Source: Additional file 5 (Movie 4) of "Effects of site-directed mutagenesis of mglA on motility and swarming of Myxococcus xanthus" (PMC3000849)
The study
The authors change single residues of MglA, a small Ras-like GTPase of the soil bacterium Myxococcus xanthus, and test gliding, swarming and development. The bacterium glides without flagella using two systems: A-motility (individual cells) and S-motility (which depends on type IV pili).

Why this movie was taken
It is a reference strain for comparison with films of wild-type and mgl mutant cells in the same medium. The strain is an aglZ- pilA- double mutant (A- S-), with defects in the motors of both systems. Cells from liquid culture settled on a slide for 20 min, were overlaid with growth medium (0.5×) and 0.5% methylcellulose, which substitutes for the cell-cell contact S-motility needs, and were kept at 32° for 30 min before filming. Single greyscale panel, no fluorescent marker, 200× magnification. The Methods give one image every 30 s for 30 min (61 time points); this file has 37 frames, so its exact span is unsure. No clock or scale bar.

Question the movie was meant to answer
What movement, if any, do cells with defects in both motility motors show in methylcellulose?

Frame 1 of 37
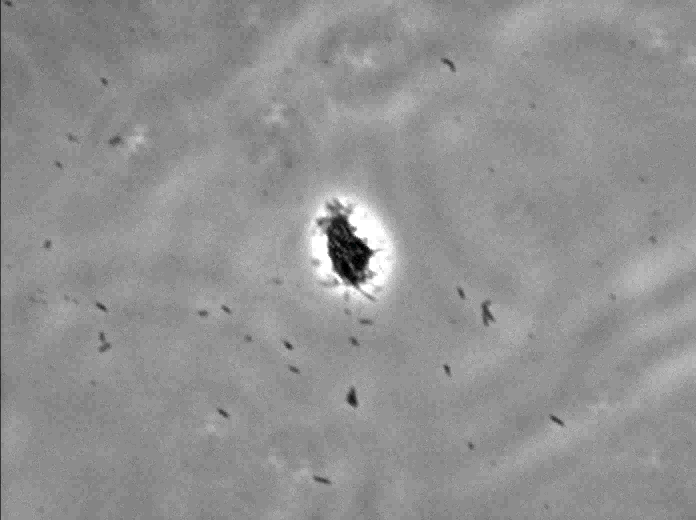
These Myxococcus xanthus cells have been disabled in both gliding systems, so the film tests what movement remains. Normally, type IV pili extend from the leading pole, attach to a neighbour, matrix or surface, and retract to pull the cell forward (S-motility). Gliding complexes containing AglZ push against the substrate along the cell body (A-motility). In other work, MglA in its GTP-bound form gathers at the leading pole, recruits AglZ and helps direct both systems, and its switching between poles underlies reversals. Here MglA should be intact, but the cells lack PilA, the pilus subunit, and AglZ. Methylcellulose lets isolated wild-type cells use their pili without neighbours, so it should not rescue cells that have no pilin.

At the start, most cells lie singly as rods scattered on the slide, and most lean roughly the same way, as if a flow during settling or overlaying lined them up before they stuck; a few form pairs or small groups. One dense clump holds many cells packed together, with single rods projecting from its edge; its phase halo reflects thickness, not secreted material. The clump probably formed in liquid culture or while settling. Surface polysaccharide may hold it, but reports differ: several pilA mutants make none (PMC4319316), while one aglZ pilA strain scored positive (PMC3016331). One frame cannot show motility. The test is whether single rods travel along their long axes and reverse, or merely jiggle and drift together with the medium.

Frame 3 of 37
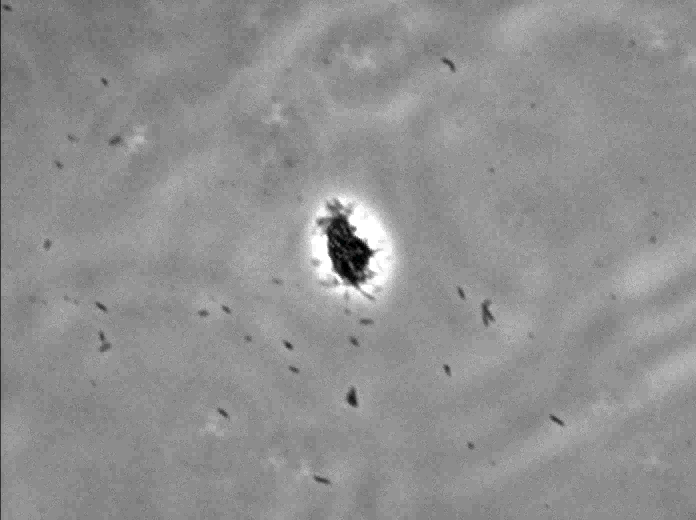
Almost all the double mutant cells stay where they settled. The rods just below the clump and the V-shaped group beside it keep their positions and long-axis directions, and the projecting cells stay anchored in the clump. There is no pole-first advance and no reversal, as expected if AglZ-dependent gliding is lost and there are no pili to pull on the methylcellulose. These rods also hardly jiggle, so most are probably stuck to the slide by their surface; adhesion seems to survive without either motor.

One cell is different. The isolated rod at the field's far corner, across the clump from the V-shaped group, moves inward by about half its own length over these two intervals. It travels more nearly broadside than pole-first. Pilus retraction and gliding both act mainly along the cell's long axis, so this looks like a loosely held cell carried by a slow local current. Two intervals, with the rod partly cut off by the field's edge, leave that tentative. If images were taken every 30 s, only about a minute has passed, and a slow or briefly paused cell elsewhere could look just as still.

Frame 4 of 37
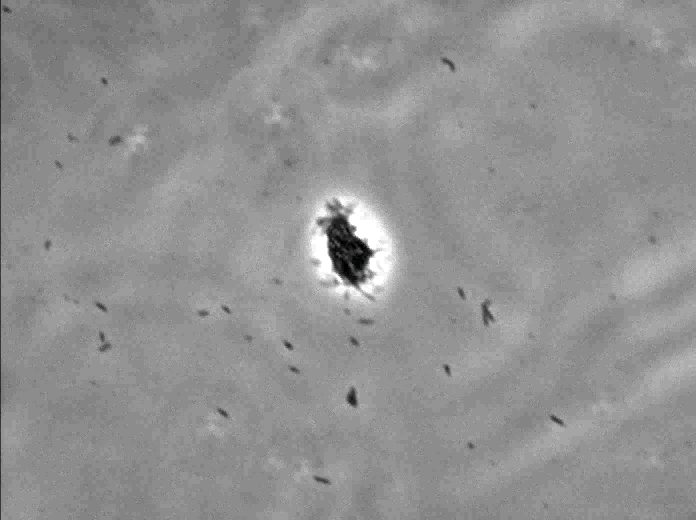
The double mutant cells still do not propel themselves visibly. The single rods, the V-shaped group and the small compact cluster below the clump keep their positions and orientations, and the long rod projecting from the clump's lower edge neither pulls free nor draws in. Only the far-corner rod shifts, by about a quarter of its length in the same direction as before and again mostly sideways, which continues its drift.

One more frame adds only a little time, but it makes a brief pause slightly less likely for the rest, because cells pausing independently would not all be expected to stay still together. Their stillness does not mean the medium is still: a slow current could pass over cells that are firmly stuck and move only a loose one. The clump gains and loses no visible cells, which fits passive cohesion, though the frames cannot show what holds it together. Stillness alone also says nothing about MglA, which may still be cycling between its nucleotide states without a working motor to direct.

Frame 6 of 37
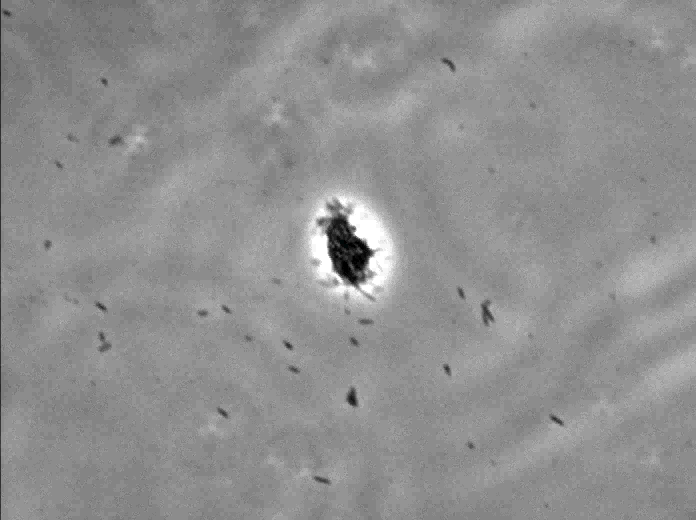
Nearly all the double mutant cells still make no visible progress. The rods around the clump keep their spacing and long-axis directions, the V-shaped group stays open at the same angle, and the projecting rod stays anchored in the clump. The far-corner rod moves on by about half its length. A small faint body above the clump, too indistinct to call a cell, has also moved since the start, by about the length of a rod and toward the V-shaped group. Two loose objects far apart moving the same general way fit a slow current better than two separate motors.

The stillness of the rest now carries more weight. At 30 s per image, about two and a half minutes have passed since the start, and at typical wild-type speeds of a few micrometres per minute a steadily gliding cell would have covered roughly its own length. Such a shift should be detectable here. The result fits the loss of both AglZ-dependent gliding and pilus retraction, though infrequent movements remain possible. Because the cells show no growth or other activity on this timescale, the frames cannot independently confirm that they are metabolically active.

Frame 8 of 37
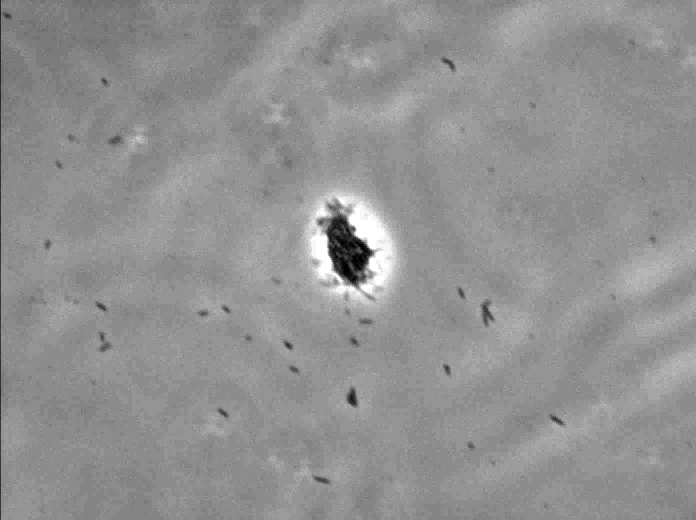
The double mutant cells, apart from the far-corner rod, remain in place, with no pole-first advance or reversal. The compact cluster below the clump, the nearby single rods and the V-shaped group keep their spacing, and the projecting rod neither leaves the clump nor slides into it. The corner rod creeps on by about a third of its length, its axis still well off the direction it travels, so passive drift remains the simplest reading; the small faint body above the clump moves on as well.

If frames are 30 s apart, the stillness now spans about three and a half minutes, so a short pause is less likely to explain it in every other cell. In other work, the gliding motor itself is the proton-driven AglRQS complex, and AglZ helps assemble it with MglA into force-transmitting adhesions. The motor proteins may therefore still be present here but unable to couple to the substrate, though these frames cannot show that.

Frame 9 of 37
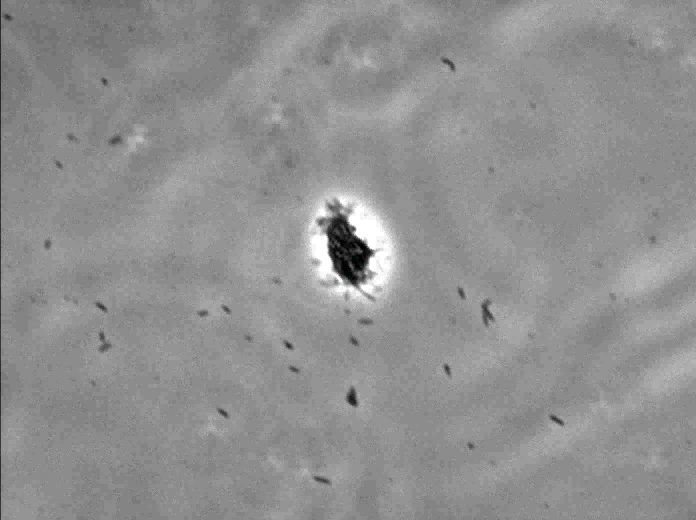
The double mutant cells again produce almost no displacement. The single rods below the clump, the V-shaped group and the compact cluster keep their positions and long-axis directions, and the projecting rod remains anchored at the clump's edge with the same length exposed. Only the far-corner rod and the small faint body above the clump creep on; the rod covers about a fifth of its length in this one interval, at its usual slow pace.

The rods inside the clump show no resolvable rearrangement. That matters because S-motility normally depends on contact between neighbours: even with cells packed together, contact brings no visible movement here, as expected when there is no pilin to build pili. Crowding and overlap in the clump could still hide small shifts, so the isolated, stationary rods remain the stronger evidence.

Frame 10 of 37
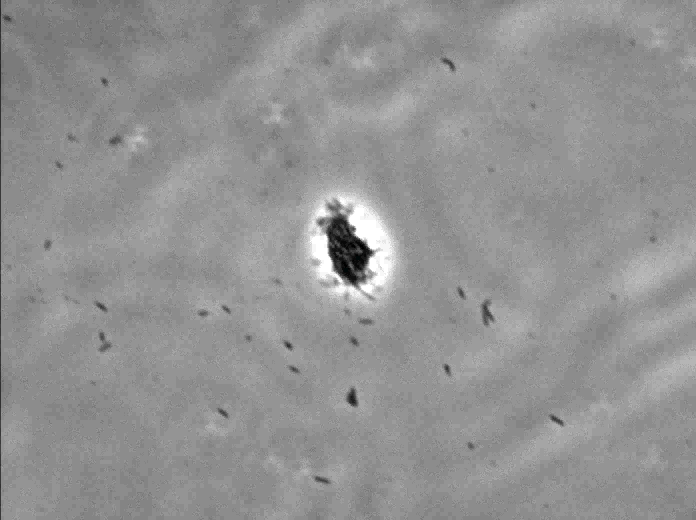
The settled double mutant cells again do not move. The single rods below the clump, the V-shaped group, the compact cluster and the rod anchored in the clump's edge all keep their positions and axes. The far-corner rod creeps on by about a fifth of its length without turning back; a cell driven by its motors would be expected to lead with a pole, and this one still travels well off its own axis.

If frames are 30 s apart, about four and a half minutes have now passed with no settled cell seen to start moving or reverse. One qualification concerns the A-motility defect: in other work, mutations in the Frz pathway partly restored gliding to aglZ mutants, suggesting that AglZ regulates the gliding machinery as well as helping to assemble it. The stillness therefore shows that these cells produce no detectable net movement, but not whether their A-motor is absent, uncoupled or held inactive.

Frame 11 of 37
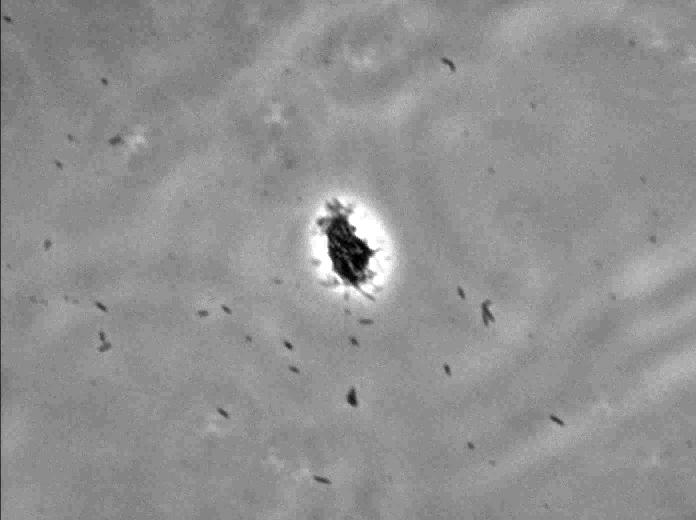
The settled double mutant cells still produce no net movement. The single rods, the V-shaped group, the compact cluster and the rod anchored in the clump keep their positions and axes. The far-corner rod barely shifts in this step, no more than the uncertainty in placing it, so one interval cannot tell a pause from its usual slow creep.

The curved rod above the clump adds a small clue: it holds the same bend from frame to frame. Myxococcus cells are flexible, and a gliding cell usually changes its curvature as its leading pole steers. A fixed bend suggests that this cell is held to the slide at several points along its length, with nothing pushing or pulling on it, though its shape could also be intrinsic, for instance in a cell close to division.

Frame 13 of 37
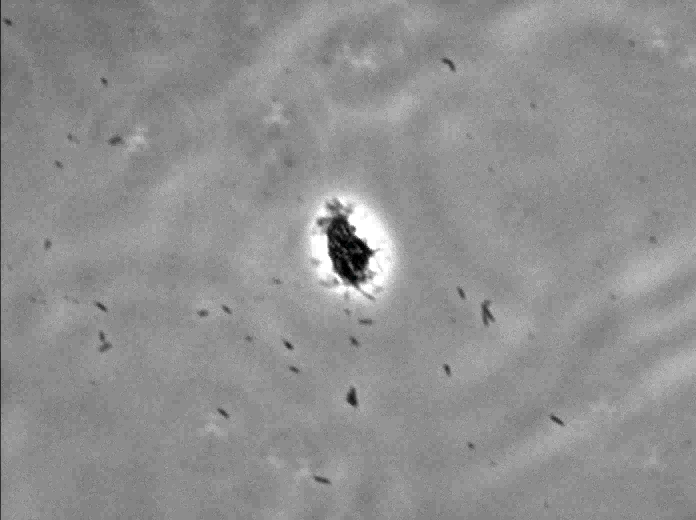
The settled double mutant cells still stay put, with no pole-first advance. The single rods below the clump, the V-shaped group, the compact cluster and the bent rod above keep their positions and axes, and the rod anchored in the clump shows the same length outside it. The far-corner rod resumes its usual pace, covering a little under half its length in two intervals, in the same direction.

Frequent reversal could also give little net displacement. In other work, cells with too much Frz signalling or without MglB, which stimulates MglA's GTPase activity, reverse very often (PMC2907295). Such cells should shuttle back and forth along their long axes between images; the settled rods do not, and the one moving rod goes only one way, although shuttling much faster than the image interval, or by less than the resolution, could be missed. Missing propulsion is therefore a better explanation than misregulated polarity. If frames are 30 s apart, six minutes have passed, close to the several minutes wild-type cells usually glide between reversals.

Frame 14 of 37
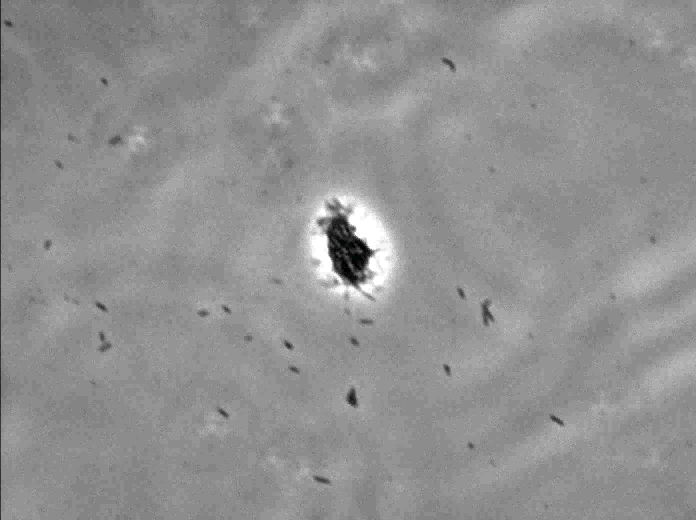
The settled double mutant cells still make no net movement: the single rods below the clump, the V-shaped group and the rod anchored in the clump keep their positions and axes. The far-corner rod moves on by about a quarter of its length, and the small faint body above the clump keeps edging toward the V-shaped group, both without reversing.

This is a useful baseline for the mglA strains. In other work, cells lacking MglA were not completely inert: they made small displacements with very frequent reversals, as if some motor activity remained without a stable front-rear polarity. Here MglA should be present but pilin and AglZ are missing, and no such back-and-forth motion is resolved. If an mglA mutant jerks back and forth in the same medium, that motion would more likely come from leftover motor activity than from passive jiggling or one-way drift, though movements between images could be missed.

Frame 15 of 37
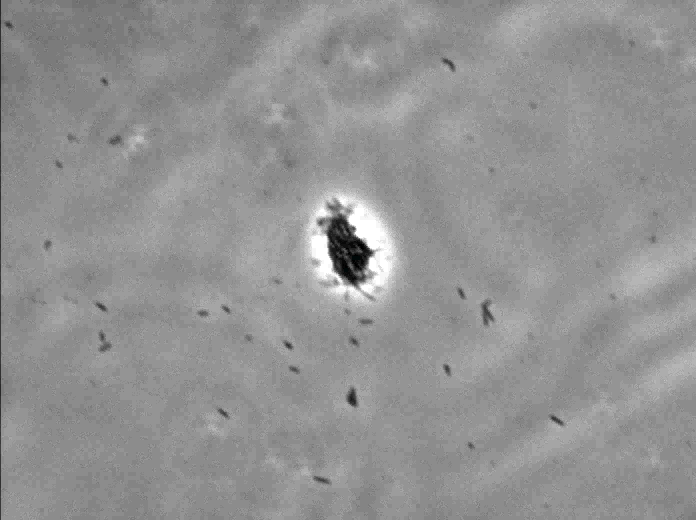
The settled double mutant cells still do not move: the single rods below the clump, the V-shaped group, the compact cluster and the rod anchored in the clump all keep their places and axes. The far-corner rod creeps only slightly in this step, in its usual direction.

The two lesions probably do not contribute equally to the stillness. In other strains and in 1% methylcellulose, cells lacking only AglZ still moved, while rapid movement was lost without pilin, whether or not AglZ was present (PMC3016331). In this medium the missing pilin is therefore probably the main cause. This film alone cannot separate the two effects, because both are absent in the same cells. The V-shaped group also stays together, as expected if no partner can pull or push itself away, though adhesion to each other or to the slide could hold them too.

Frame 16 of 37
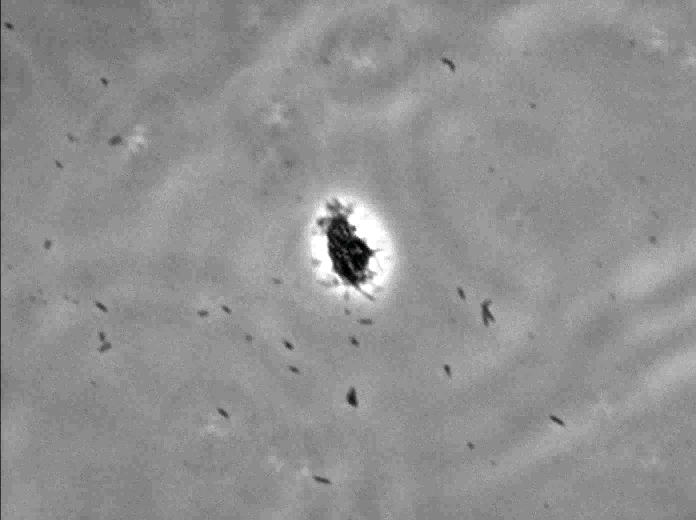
The settled double mutant cells still do not travel. The single rods below the clump, the compact cluster and the V-shaped group keep their positions and axes, and the rod anchored in the clump's lower edge shows the same length outside it. Beside the clump, on the side facing the V-shaped group, a thin faint streak in the halo lies where it has lain since the start; it may be a slender cell lying alone, and it neither grows nor moves. The far-corner rod again shifts slightly, in the same direction as before.

If frames are 30 s apart, seven and a half minutes have passed. Myxococcus typically takes hours to double, so live cells would lengthen only a few percent in that time, too little to resolve. The lack of visible growth is therefore no sign that these cells are dead.

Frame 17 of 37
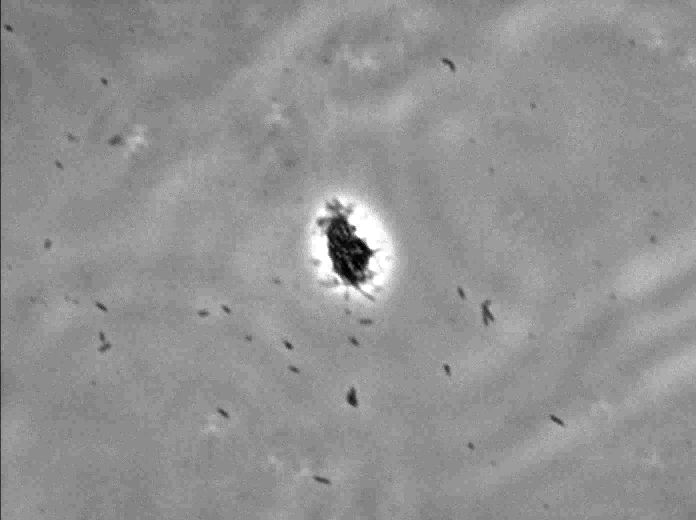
The settled double mutant cells still do not travel. The single rods below the clump, the compact cluster and the rod anchored in the clump's lower edge all keep their places, and the thin streak beside the clump stays where it was. The far-corner rod moves on by about a quarter of its length.

In other work, piliated cells in methylcellulose could tether by their pilus tips and stand up from the surface, generally stopping their sideways travel while upright, and when lying flat they moved mostly lengthwise (PMC4731782). Without pilin, a cell attached here must be held by other surface material. The corner rod fits neither pattern: it lies flat yet travels obliquely, as a passively carried cell would. Piliated cells lacking exopolysaccharide also moved sideways more often in that work, but cells without pilin cannot use that route. No settled cell has started directed movement.

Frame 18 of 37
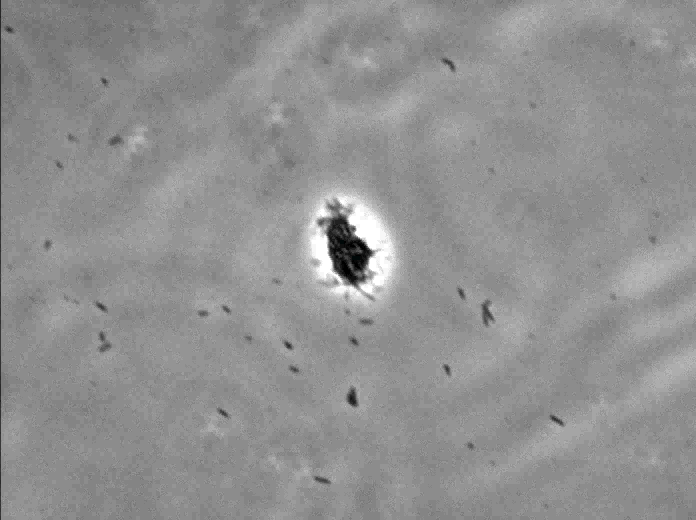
The settled double mutant cells still do not travel, now about halfway through the file. The single rods, the V-shaped group and the compact cluster keep their places and axes, and the rods fringing the clump keep their arrangement. The far-corner rod has by now moved about three and a half of its own lengths since the start, always one way. The streaks of light and dark inside the clump have changed slowly and slightly since the first frames while its outline held; cells in the pile may be settling, but the overlap hides what moves.

The unchanged fringe shows the motility defect at the scale of a group. In other work, motile Myxococcus cells leave the edge of a group singly or as rafts, and this is how a swarm expands. Here no edge cell has been seen to leave, and the clump has not visibly spread, as expected if its cells can neither pull with pili nor push with AglZ-dependent gliding complexes. Because swarms usually expand over hours, this short film supports that link only weakly, and cohesion within the clump could also hold edge cells back.

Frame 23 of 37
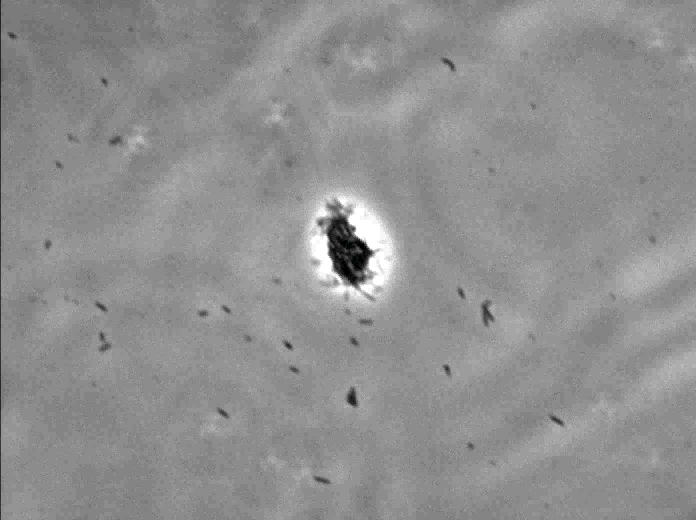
Nearly all the double mutant cells stay where they settled, while the isolated rod at the field's far corner, across the clump from the V-shaped group, moves on by almost its own length over these five intervals. It goes the same way throughout, at much the pace it has kept before. Neighbouring rods and the clump hold still, which rules out a stage shift. The small faint body above the clump also keeps moving toward the V-shaped group, so the medium near the slide is probably flowing slowly past cells that are stuck.

Pilus retraction should be impossible without pilin. The rod's path lies about 40 degrees off its long axis, and no reversal is seen. A motor pushing along the cell body should move it lengthwise, so the rod is probably weakly attached and carried by the current, though some leftover gliding activity without AglZ remains possible. If images are 30 s apart, it creeps at about 1-2 µm per minute, slower than wild-type cells usually glide. The population remains essentially non-motile.

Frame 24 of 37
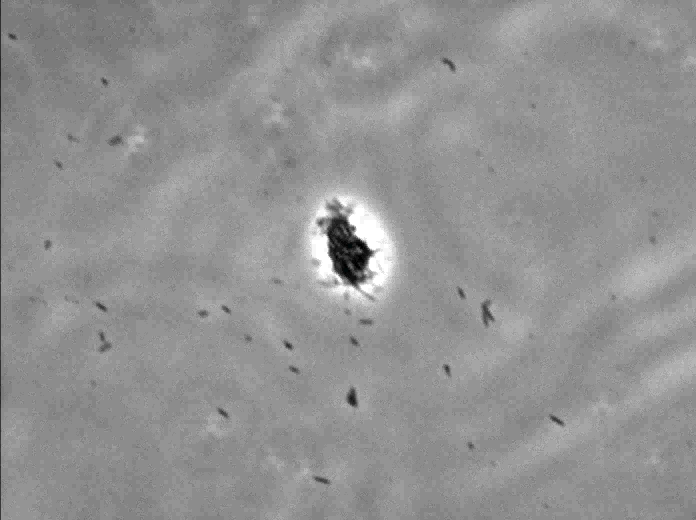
The settled double mutant cells again show no movement. The single rods below the clump, the V-shaped group and the bent rod above keep their positions and axes, and the rod anchored in the clump's lower edge has the same length exposed. The streaks inside the clump continue their slow, slight change in contrast, but its fringe does not rearrange.

The far-corner rod shifts by only about a tenth of its length in this step. That is within the step-to-step variation seen before, so it need not have slowed, and one interval cannot settle it. A loosely held cell could creep unevenly as it catches on the slide and frees itself; a leftover motor that works only intermittently could look the same. Travel along its long axis, or a reversal, would favour a motor. So far neither is seen, and passive creep remains the simpler guess.

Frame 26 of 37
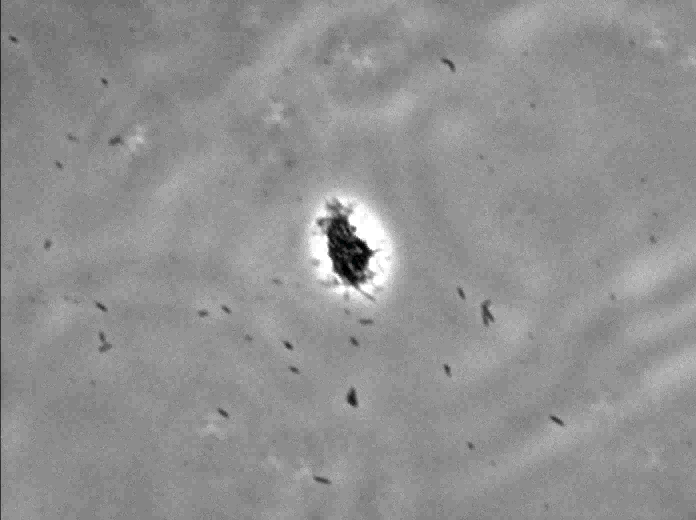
The isolated far-corner rod is still creeping, by about a third to two fifths of its length over these two intervals and in the same general direction as before. That is its usual pace, so the small step in the preceding interval was not a stop. If images are 30 s apart, it is probably moving at about 1-2 µm per minute, at or below the slow end of wild-type gliding. Its path runs at about 40 degrees to its long axis. Pole-first propulsion would follow that axis, so this favours a loosely held cell drifting in a local current, although leftover gliding activity without AglZ cannot be excluded.

The other double mutant cells hold still, including the rods nearest this one, the V-shaped group and the clump's fringe. The exception is therefore a property of one cell or its attachment, not a general recovery of motility.

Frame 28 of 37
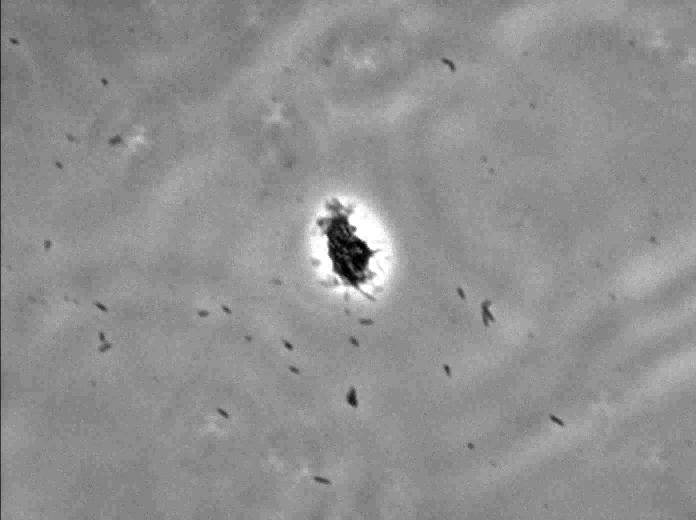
The isolated far-corner rod is still creeping, by about a third of its length in the same general direction as before, with no reversal. Above the clump, the small faint body that has been edging toward the V-shaped group now lies close to a second small body, which stays put. Neither is distinct enough to call a cell with confidence.

The moving body and the rod lie far apart yet head in similar directions, which favours a weak current carrying loosely held objects: unaligned cells driven by leftover gliding motors would be expected to head along their own axes. The drift is selective, because the second small body and the other double mutant cells, including the V-shaped group, the bent rod and the clump's fringe, stay put, presumably held to the slide by their surface. The absence of drift in most cells is therefore a measure of adhesion, not of still medium.

